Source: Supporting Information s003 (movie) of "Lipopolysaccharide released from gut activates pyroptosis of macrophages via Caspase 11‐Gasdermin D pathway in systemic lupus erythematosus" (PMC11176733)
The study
The authors examine pyroptosis, a lytic form of programmed cell death, in macrophages in systemic lupus erythematosus. They use patient samples, lupus-prone MRL/lpr mice, healthy C57BL/6 control mice and mouse macrophage cell lines.

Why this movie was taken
It belongs to a time-lapse test of how serum affects J774A.1 mouse macrophages. Cells were cultured in medium with 20% PBS, 20% serum from C57BL/6 mice or 20% serum from MRL/lpr mice. The file does not state its condition; it is most probably the MRL/lpr serum group, but this is not certain. Single panel of transmitted light, greyscale, with no fluorescent marker, on a DeltaVision Elite system. The printed clock runs from 00:00:08 to 07:39:08 (h:min:s); about 154 distinct frames, so about 3 min apart, with frames repeated in the file. Scale bar 25 µm.

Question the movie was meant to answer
Does the shape or integrity of the macrophages change during culture with the added serum, and if so, how and when?

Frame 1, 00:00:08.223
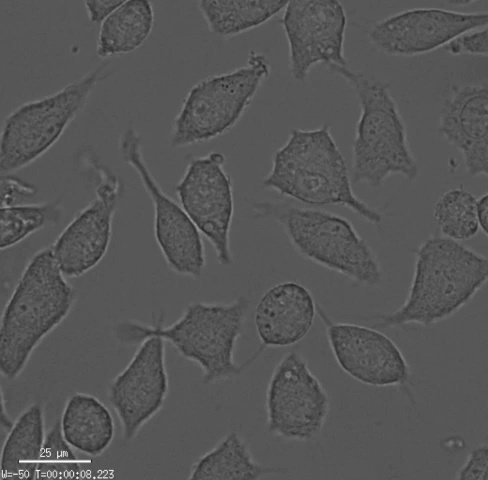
These are J774A.1 macrophages, adherent phagocytes that crawl on actin-driven protrusions, engulf material into vacuoles and sense danger through surface and cytosolic receptors. Lupus serum can carry autoantibodies, immune complexes and cytokines that could engage those receptors; whether this dish received it is probable, not certain. The experiment asks whether serum pushes the cells into lysis. In pyroptosis, as known from other work, cleaved gasdermins perforate the plasma membrane, ions and water enter, the cell swells into a clear balloon, and the membrane finally ruptures. Without a dye, those steps must be read from shape and from the refractive contrast of cytoplasm against medium.

At the start, most cells are intact and well attached. They are spindle-shaped or polygonal, pulled out by thin tails and adhesion points, and their granular cytoplasm fills a continuous outline. One spread cell shows a clear nuclear boundary with a probable nucleolus; its neighbour holds a few round vacuoles, probably from fluid uptake or phagocytosis. A few cells are rounded but still dense and granular, so they may be loosely attached or preparing to divide. Small knobs sit on a few cell ends, and an irregular, vacuolated cell at the field's edge may already be stressed. No cell shows a clear pyroptotic balloon, which gives a mostly healthy baseline.

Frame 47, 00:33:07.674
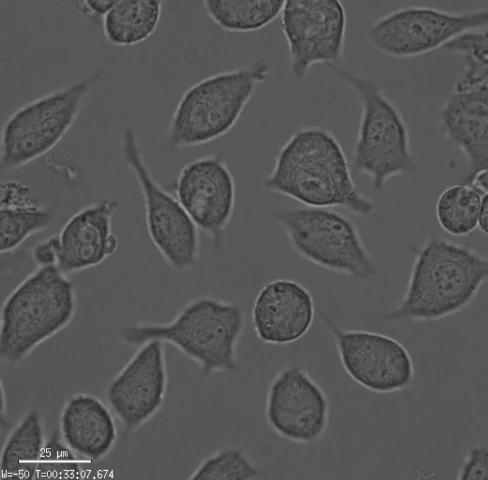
The macrophages are remodelling their attachments and cortex, but none is visibly lysing. The most active cell pulls in its long tail within about 9 minutes and leaves a thin strand behind, probably a membrane remnant still stuck to the substrate. It then puts out thin, curled folds along its side, probably actin-driven ruffles sampling fluid. By 33 minutes its body is shorter, with rounded knobs at its side and near its neighbour. These could be collapsing ruffles or small blebs, where membrane lifts off a weakened cortex; shape alone cannot separate them.

Several other cells lose their spiky margins and become smoother or rounder, as expected if edge adhesions release and cortical tension pulls the outline in. Their cytoplasm stays dense and granular, which argues against pyroptotic ballooning so far. Serum signalling could drive this contraction, but so could transfer to the microscope or illumination. The sharper nuclei and outlines may partly reflect a focus shift.

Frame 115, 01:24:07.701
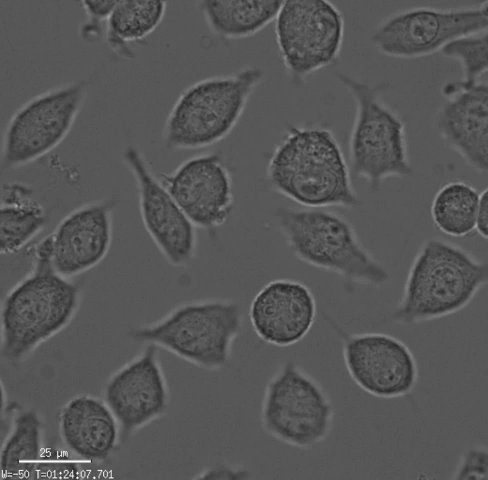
Nearly all macrophages keep reworking their surfaces with their membranes apparently intact, but one begins to change as the interval ends. The cell that carried knobs at 33 minutes has reabsorbed most of them by about 48 minutes and regained a smooth, tapered outline. That reversal favours collapsing ruffles or recoverable blebs over early lysis.

Ruffling then becomes prominent elsewhere. The cell pressed against the long spindle cell throws up folds on its free side from about 48 minutes, including a bright, curled fold at 1:06 that is gone by 1:15. The large polygonal cell rounds up and grows a fringe of short projections. A nearby spread cell shows a ringed vacuole at 1:06 that has broken up by about 1:18. Together these suggest actin-driven macropinocytosis, perhaps stimulated by serum, although uptake itself is not visible.

The isolated round cell stays round and undivided with no evident chromosome plate, making mitosis less likely. No cell balloons. However, the round cell beside the small polygonal one loses its dark rim and part of its bright edge between 1:21 and 1:24, and its nucleus starts to show. Leakage of soluble cytoplasm or sudden flattening could both do this.

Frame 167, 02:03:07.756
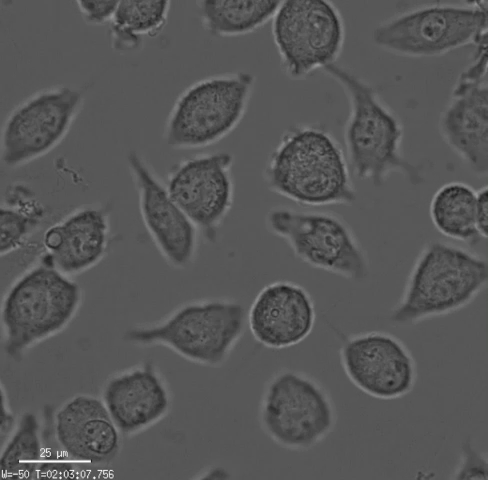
One macrophage now shows the first sign of probable lytic failure, while the others keep remodelling. The paling that began at 1:24 in the round cell beside the small polygonal one is complete by about 1:30: the cell is broad and pale, with its nucleus sharply outlined. Its internal movement then falls to about half through 2:03. A leaking plasma membrane would do this: soluble cytoplasm thins until its refractive index nears that of the medium, and the nucleus stands out. No balloon appears, so flattening by re-spreading remains possible, and shape alone cannot identify gasdermin pores.

Elsewhere, a clear sphere about 6 µm wide forms by 1:42 where two cells meet and persists for 20 minutes. It is probably a large vacuole or a stalled bleb; its cell stays granular and still makes protrusions. A spread cell ruffles at 1:42, then retracts its tail and forms a blunt knob. The long-tailed cell extends a process until it reaches the large cell above it, and the polygonal cell withdraws its tail and rounds. These active, reversible cortical changes argue that most cells are still alive.

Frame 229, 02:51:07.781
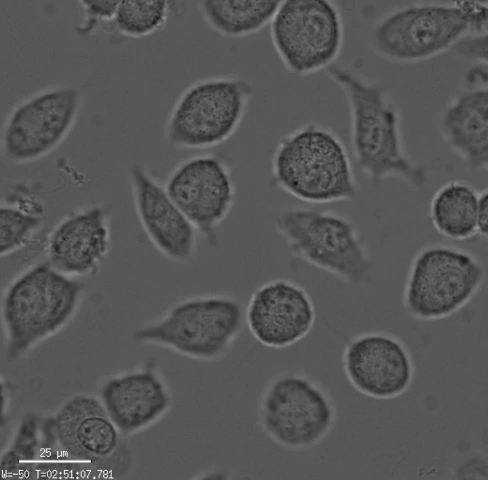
The probable lytic cell has progressed, while its neighbours still run a working actin cortex. Its cytoplasm stays pale around a nucleus that is now more sharply ringed, and from about 2:24 a faint, rounded bulge extends past the nucleus on its free side. This is probably membrane inflated by water entry through a leaky surface, which strengthens the lytic reading over re-spreading. A thin lamella remains possible, and the pore is unidentified.

The clear sphere on the other cell moves inside that cell's outline by about 2:30, fades, and is gone by about 2:42. Its cell stays granular and ruffled throughout, so the sphere was probably a vacuole and not a step to lysis. The long-tailed cell pulls its process back from the large cell above by 2:24, curls its tip at 2:33, then extends it again by 2:42 while ruffling along its flank. The spread cell resorbs its knob by 2:09 and flattens, ruffling as it does, so it looks paler but alive. The polygonal cell on the right withdraws its pointed ends and rounds, staying dense.

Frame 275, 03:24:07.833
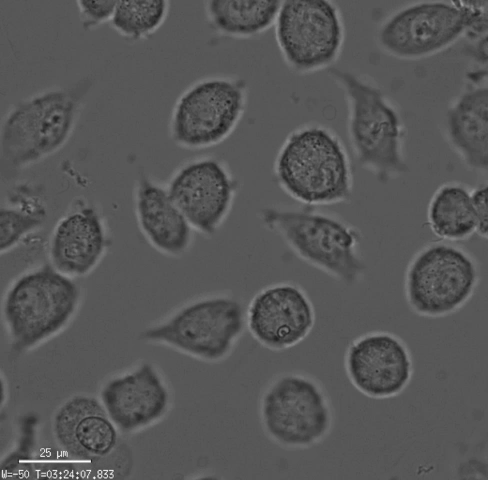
A second macrophage, the spindle cell at the far left, has probably begun to lose membrane integrity. Between 2:57 and 3:09 its bright edge falls away, its cytoplasm pales and its nucleoli stand out. Its internal movement then drops to about a third and stays low, while it keeps its pointed outline. Thinning by spreading could also pale a cell, but its edge should then keep moving. In pyroptotic macrophages elsewhere, movement stops when the membrane lets dye in (PMC5682879); no dye tests that here. The first probable lytic cell barely changes over 33 minutes, with the same pale cytoplasm, ringed nucleus and faint bulge.

The others still drive their cortex with actin. The spread cell below the large polygonal one gathers dark folds along its flank, throws out a curled fold at 3:18, and carries a compact knob there by 3:24. The round doublet sends out thin curled folds that change within minutes. The long-tailed cell retracts its lower process, while the polygonal cell at the right finishes rounding but stays dense.

A ringed body in the central round cell, smaller earlier, enlarges to about 4 µm by 3:06 and persists, probably a macropinosome or phagocytic vacuole, although its capture is not visible.

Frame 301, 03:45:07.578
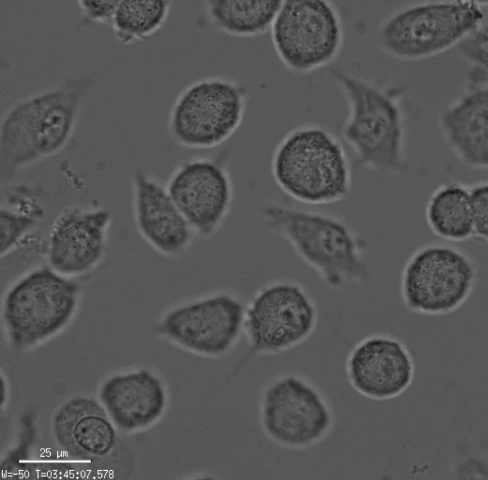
The central round macrophage changes most, and it may be starting to fail. It breaks its round outline by 3:36, putting small projections toward its pear-shaped neighbour. From about 3:30 its bright edge weakens, its internal movement slows, and by 3:45 its nucleoli begin to show. Early leakage or spreading onto the substrate could do this. A pointed process on the same side darkens and reaches nearly 20 µm by 3:45. It runs along a faint strand that has joined the cell to the substrate since the start, so it is probably a retraction fibre refilled with cytoplasm rather than a new outgrowth. The ringed body turns from round to elongated, suggesting a deformable vacuole, though tilting of an engulfed object could look similar.

The far-left cell stays pale and nearly still, which favours leakage over spreading, and the first probable lytic cell is unchanged.

The pear-shaped cell withdraws much of its tail. The long-tailed cell raises a rounded lobe by 3:36 and flattens it by 3:45, while the spread cell loses its flank knob by 3:30 and forms folds at its lower end. Such quick reversals favour ruffling over lytic ballooning. The doublet's curled folds also disappear by 3:36, with its outline intact.

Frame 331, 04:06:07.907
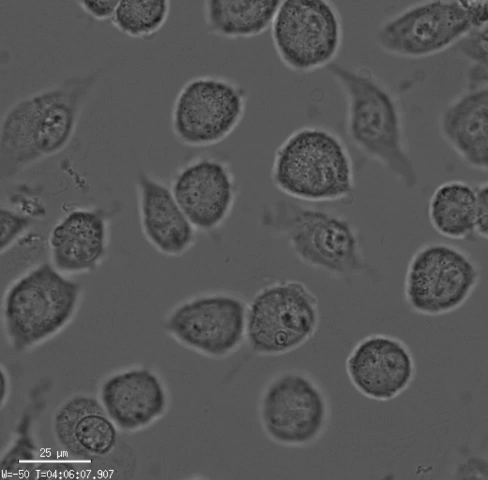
Two more macrophages now look as if they are losing membrane integrity. The central round cell has lost most of its density by about 4:00, and its nucleus and nucleoli show clearly. Thin, spiky folds rise on the edge away from its fading process at 3:57 to 4:03, and by 4:06 smooth, clear lobes of membrane stand there. These look more like blebs, membrane lifted off the cortex, than actin-filled lamellae. Its ringed body turns round again, now with a dark centre, which suits an engulfed particle or loaded vacuole that has rotated.

The spread cell below the large polygonal one loses its blunt lower knob by 3:51. Between 3:54 and 4:03 it pales, its nucleus becomes ringed, and its side process dims. Thinning by spreading could look similar, but its folds stop at the same time, so leakage is likelier.

The neighbouring long-tailed cell regrows its lower process by 4:03 and becomes spindle-shaped, a sign of a working cytoskeleton. The far-left cell and the first probable lytic cell stay pale and nearly still, and no cell has a large balloon.

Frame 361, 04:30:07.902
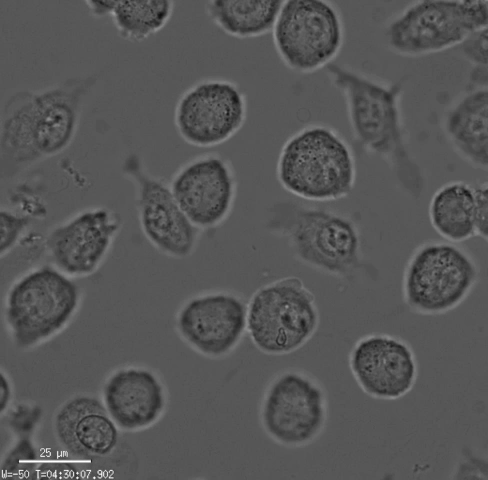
Another macrophage begins to fail, while its neighbours still take in fluid and re-polarise. The tapered cell pressed against a round neighbour lengthens its process, which has a knobbed tip by 4:18. From then to 4:30 its body pales and its nucleus emerges. Spreading could do this, but the same change marked the cells that later fell still. The spread cell is now nearly motionless around its ringed nucleus, which favours leakage there. The central round cell keeps its smooth, clear lobes almost unchanged from 4:12 beside pale cytoplasm, as expected of stable blebs on a dead cortex and not of ruffles, which turn over in minutes. The far-left cell gains a faint, rounded border on one side from about 4:18 to 4:30, probably early ballooning. The first probable lytic cell is unchanged.

The small cell beside the debris is still working. An edge fold at 4:06 to 4:09 is followed by a ringed vacuole about 5 µm wide at the same end by 4:12 to 4:15. The ring shrinks by 4:24, while the cell elongates and ruffles at the opposite end. A macropinosome is likely, although closure of the fold is not visible. The pear-shaped cell withdraws its point, and the long-tailed cell raises a second short process.

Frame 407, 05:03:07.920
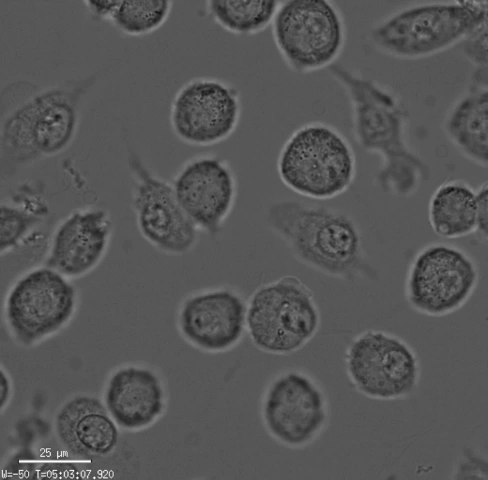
The isolated round macrophage at lower right begins to fail, while its neighbours still probe one another. Between 5:00 and 5:03 its bright edge drops, its body becomes wider and paler, its nucleus clears, and its rim is finely spiked. Early permeabilisation or re-spreading could explain this. The far-left cell's rounded border grows into a distinct, thin-walled arc by about 4:54, probably membrane inflated by water entry more than an hour after that cell paled. The tapered cell's nucleus becomes sharply ringed by about 4:36, and its internal movement then dies down, which favours leakage over spreading. The spread cell's far end comes into view, but its edge does not ruffle. The first probable lytic cell is unchanged.

The central cell's ringed body shrinks to a small dot by 4:48, suggesting a vacuole that collapsed, unless it left focus.

The long-tailed cell extends its lower process until its tip meets, or nearly meets, the doublet at 4:45 to 4:51, then pulls back by 4:57 and rolls the tip into a curled lobe. Reaching out and retreating within minutes requires working actin and contractility. The doublet folds its edge at 4:48 and again at 5:00, then shows a round vacuole there at 5:03, probably a macropinosome, though closure is not visible.

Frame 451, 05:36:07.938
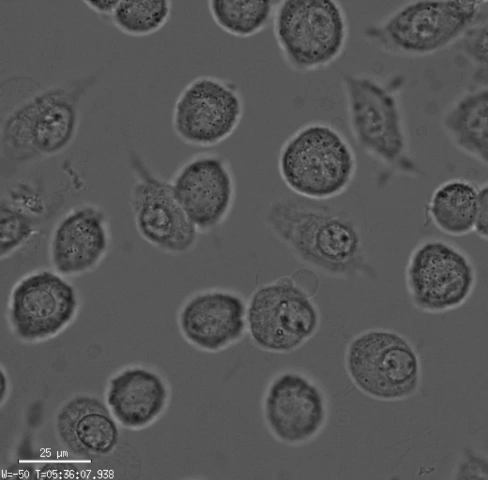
Two macrophages now show later steps of lytic failure. On the central round cell, which has been pale with small clear lobes since about 4:06, one lobe starts to inflate at about 5:12 and becomes a smooth, thin-walled sphere about 10 µm wide by 5:36, while its nucleus and granules hardly shift. Water entry has probably stretched membrane detached from the cortex, more than an hour after the cytoplasm thinned. The isolated round cell at lower right loses its edge spikes by about 5:15, then becomes smooth, pale and slightly wider around a ringed nucleus, which favours permeabilisation over re-spreading. Both fit pyroptosis, but shape cannot identify gasdermin pores.

The far-left cell's thin-walled arc persists and widens slightly, strengthening ballooning there. The spread cell and the tapered cell barely change, as expected of cells that have lost a working cortex.

Others remain active: the long-tailed cell reaches the doublet again around 5:15 to 5:18, the doublet throws up branched folds, and the long-tailed cell shortens by 5:36.

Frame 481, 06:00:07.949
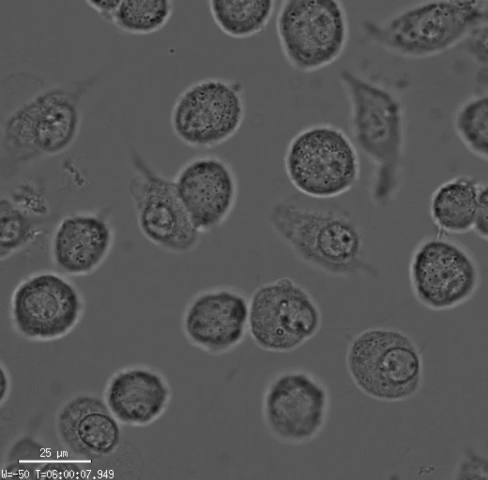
The central round macrophage's balloon keeps expanding as it loses contrast. The thin-walled sphere widens from about 10 to 12 µm by 5:54 and then fades, leaving only a faint arc at 6:00 beside a small clear bleb. Its contents have probably come to match the medium, although a focus effect could add to the fading; nothing shows the membrane rupturing. The cell body barely changes, as expected if most soluble cytoplasm had already leaked.

The tapered cell, pale since about 4:30, raises a clear, thin-walled bleb on its free side from about 5:45, reaching roughly 8 µm by 6:00. Paling again comes well before ballooning, which makes spreading unlikely for this cell. The isolated round cell at lower right stays pale with a ringed nucleus, and the spread cell remains nearly static.

Others clearly still have working cytoskeletons. The long-tailed cell merges its forked lower folds into one blunt process, lengthening it from 5:45 to 6:00. The doublet raises a curled fold by 5:54, then meets, or nearly meets, the dense round cell below with thin strands. The polygonal cell at the right edge contracts and rounds by 6:00, so contractile cells and leaky ones coexist.

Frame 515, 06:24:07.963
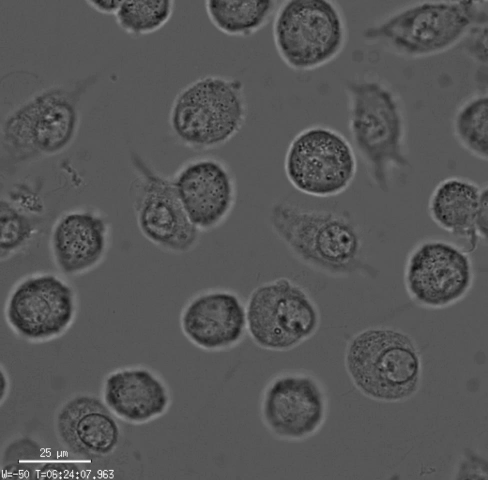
A further macrophage is probably starting to lose membrane integrity. The oval cell above the tapered pair begins to lose its bright edge at about 6:00 and is clearly paler by 6:12, and its internal movement falls to about half. By 6:24 its nucleus shows near one edge and its rim is finely spiked. The isolated round cell at lower right looked like this before it became smooth and pale, so early permeabilisation is plausible. Spreading onto the substrate could look similar, and a smooth, static outline would favour leakage.

Cells that already leaked are still changing slowly. The tapered cell's clear bleb persists and broadens, and a wide, very faint arc rises from the spread cell toward the large polygonal cell from about 6:06, probably a low-contrast balloon. The central round cell keeps its small bleb, but its large balloon can no longer be traced, so whether it ruptured is open.

The long-tailed cell still remodels: its lower process shortens from about 6:03 and ends as short, forked points by 6:24, showing working adhesion and contractility. The doublet loses its thin strands by 6:03, then throws a curled, branched fold toward the dense round cell at 6:24. The small cell beside the debris draws out a tapered end, so it too keeps an active cortex.

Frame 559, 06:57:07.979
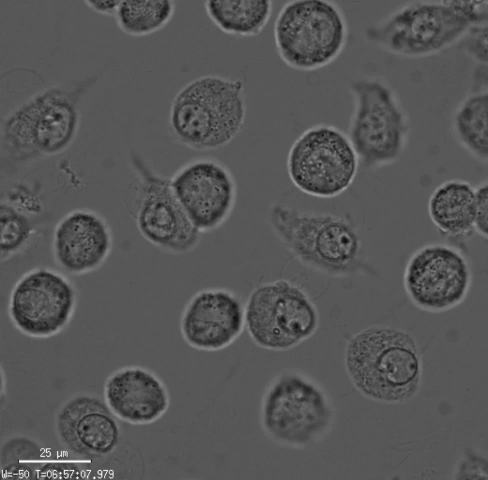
The oval macrophage above the tapered pair is probably losing membrane integrity. It stays pale and barely moves while its nucleus and nucleoli sharpen through 6:57, as expected if soluble cytoplasm leaks out. The small knob on its edge persists, and that static outline weakens the spreading alternative, although no balloon forms.

The central round cell's balloon comes back into view from about 6:42 as a thin, dark-edged ring about 17 µm wide by 6:54. It lies where the sphere faded at 6:00 and continues its growth, so it probably never ruptured but lost contrast as its contents matched the medium. The tapered cell's bleb has spread along its side to about 13 µm. The faint arc beside the first probable lytic cell, the outline of its earlier bulge, also persists.

Dense cells still contract. The long-tailed cell withdraws its forked lower process by about 6:36 to 6:45, ending compact against its round neighbour. The small cell beside the debris rounds up, and the doublet loses its curled fold by 6:27. The dense round cell at the bottom becomes irregular by 6:54 as its edge contrast drops. Spreading, lifting off or early leakage would fit.

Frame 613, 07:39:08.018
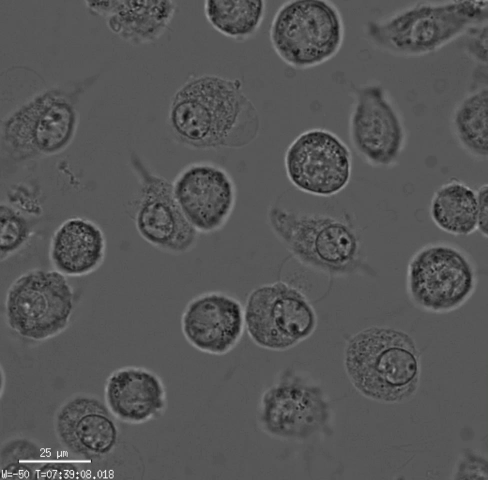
The oval macrophage above the tapered pair now makes the movie's clearest case for pyroptosis-like lysis. After more than an hour of pale, still cytoplasm, it lifts a clear, thin-walled bulge by 7:27, which widens to 7:39 while nucleus and granules stay put. Water entry is probably inflating membrane detached from the cortex, making spreading unlikely; permeabilisation seems to precede ballooning, although gasdermin is not shown.

Other balloons diverge. The central round cell's ring becomes nearly complete at about 18 µm and seems to stop growing, so its membrane still holds together. The tapered cell's bleb fades away by about 7:30, by rupture or loss of contrast. The isolated cell at lower right has paled without any visible balloon.

Three more cells lose density with ragged rather than smooth rims: the bottom cell by 7:15, a cell at the top edge between about 7:09 and 7:18, and the dense round cell at the left, which pales from about 7:21 and gains a ragged rim and clearer nucleus by 7:30. Early leakage or spreading fits these. The doublet throws out a fold at 7:03 and withdraws it by 7:12, so live and failing cells still coexist, asynchronously, at the end.

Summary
J774A.1 macrophages crawl, sample fluid and probe neighbours with an actin cortex under an intact, osmotically controlled membrane. At 00:00 most are dense and spindle-shaped or polygonal. Over the next three hours many withdraw their tails and round up, while ruffles and vacuoles come and go, which shows a working cortex.

Cells then fail one by one. Each loses its bright edge, pales around a ringed nucleus and nearly stops moving inside: the first round cell at 1:21 to 1:30, the far-left cell at about 3:00, the central cell between 3:30 and 4:00, the spread cell at about 3:57, the tapered cell at about 4:24, the lower-right cell at about 5:03 and the oval cell at about 6:03. Clear, thin-walled membrane lifts from six of these seven later. Leakage probably dilutes the cytoplasm first, and water entry then lifts the membrane off the cortex. Neighbours stay sharp and active throughout, so focus does not explain the paling. Three more cells pale with ragged rims after about 7:00, and many dense, moving cells persist to 7:39.

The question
Yes, shape changes, and integrity probably fails in a minority of cells. Rounding dominates the first three hours. Paling starts at 1:24 and accumulates to seven clear cases and three uncertain ones by 7:39, of roughly two dozen cells in view. A faint bulge appears at about 2:24 on the first cell. Later come the far-left arc (about 4:30), the central cell's blebs (4:06) and large balloon (5:12 onward), the tapered cell's bleb (5:45), a faint arc on the spread cell (about 6:06) and the oval cell's balloon (7:27).

The movie answers partly. The frames at 00:00, 2:51, 4:06, 6:00 and 7:39 show the sequence, and the oval cell is the strongest case. Without a dye, permeability is inferred, and pyroptosis cannot be separated from other lytic death. In the study's two other movies, whose conditions are also unstated, cells ruffle and some round, but none in the frames examined up to 7:18 clearly becomes smooth, pale and still with a ringed nucleus; an object with a clear rim at the edge of one field could not be judged. That contrast suggests that the failure depends on the condition, but with one field each and no labels it cannot be attributed to lupus serum.

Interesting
1. Paling and stillness come before visible ballooning, by under half an hour in the central cell and by about one to two hours in five others; the lower-right cell never visibly balloons. Counting balloons would therefore underestimate death. In other macrophages, movement stops when gasdermin pores admit dye, and death can be separated from lysis (PMC5682879). I am fairly confident of the order. Propidium iodide, a cytosolic fluorescent protein and LDH release could time each step.

2. A balloon can outlast its own contrast. The central cell's grows from about 10 to 18 µm over some two hours, nearly vanishing on the way, and is still whole at the end. Pale cells also keep their outline for hours; the first does so for about six. Slow osmotic swelling without final rupture would fit. Macrophages lacking NINJ1, or given glycine, also stay ballooned (PMC9754625), but nothing here tests NINJ1. A membrane dye, or changing NINJ1, would help.

3. Failure is asynchronous, and cells touching pale neighbours can stay dense. Differences in serum uptake or inflammasome readiness may set each cell's timing; the central cell carried a loaded-looking vacuole before it failed, but one cell proves no link. The asynchrony is fairly sure, its cause unknown. Tracking labelled immune complexes alongside an ASC-speck reporter and a death dye, with caspase or gasdermin D knockouts, could test it.

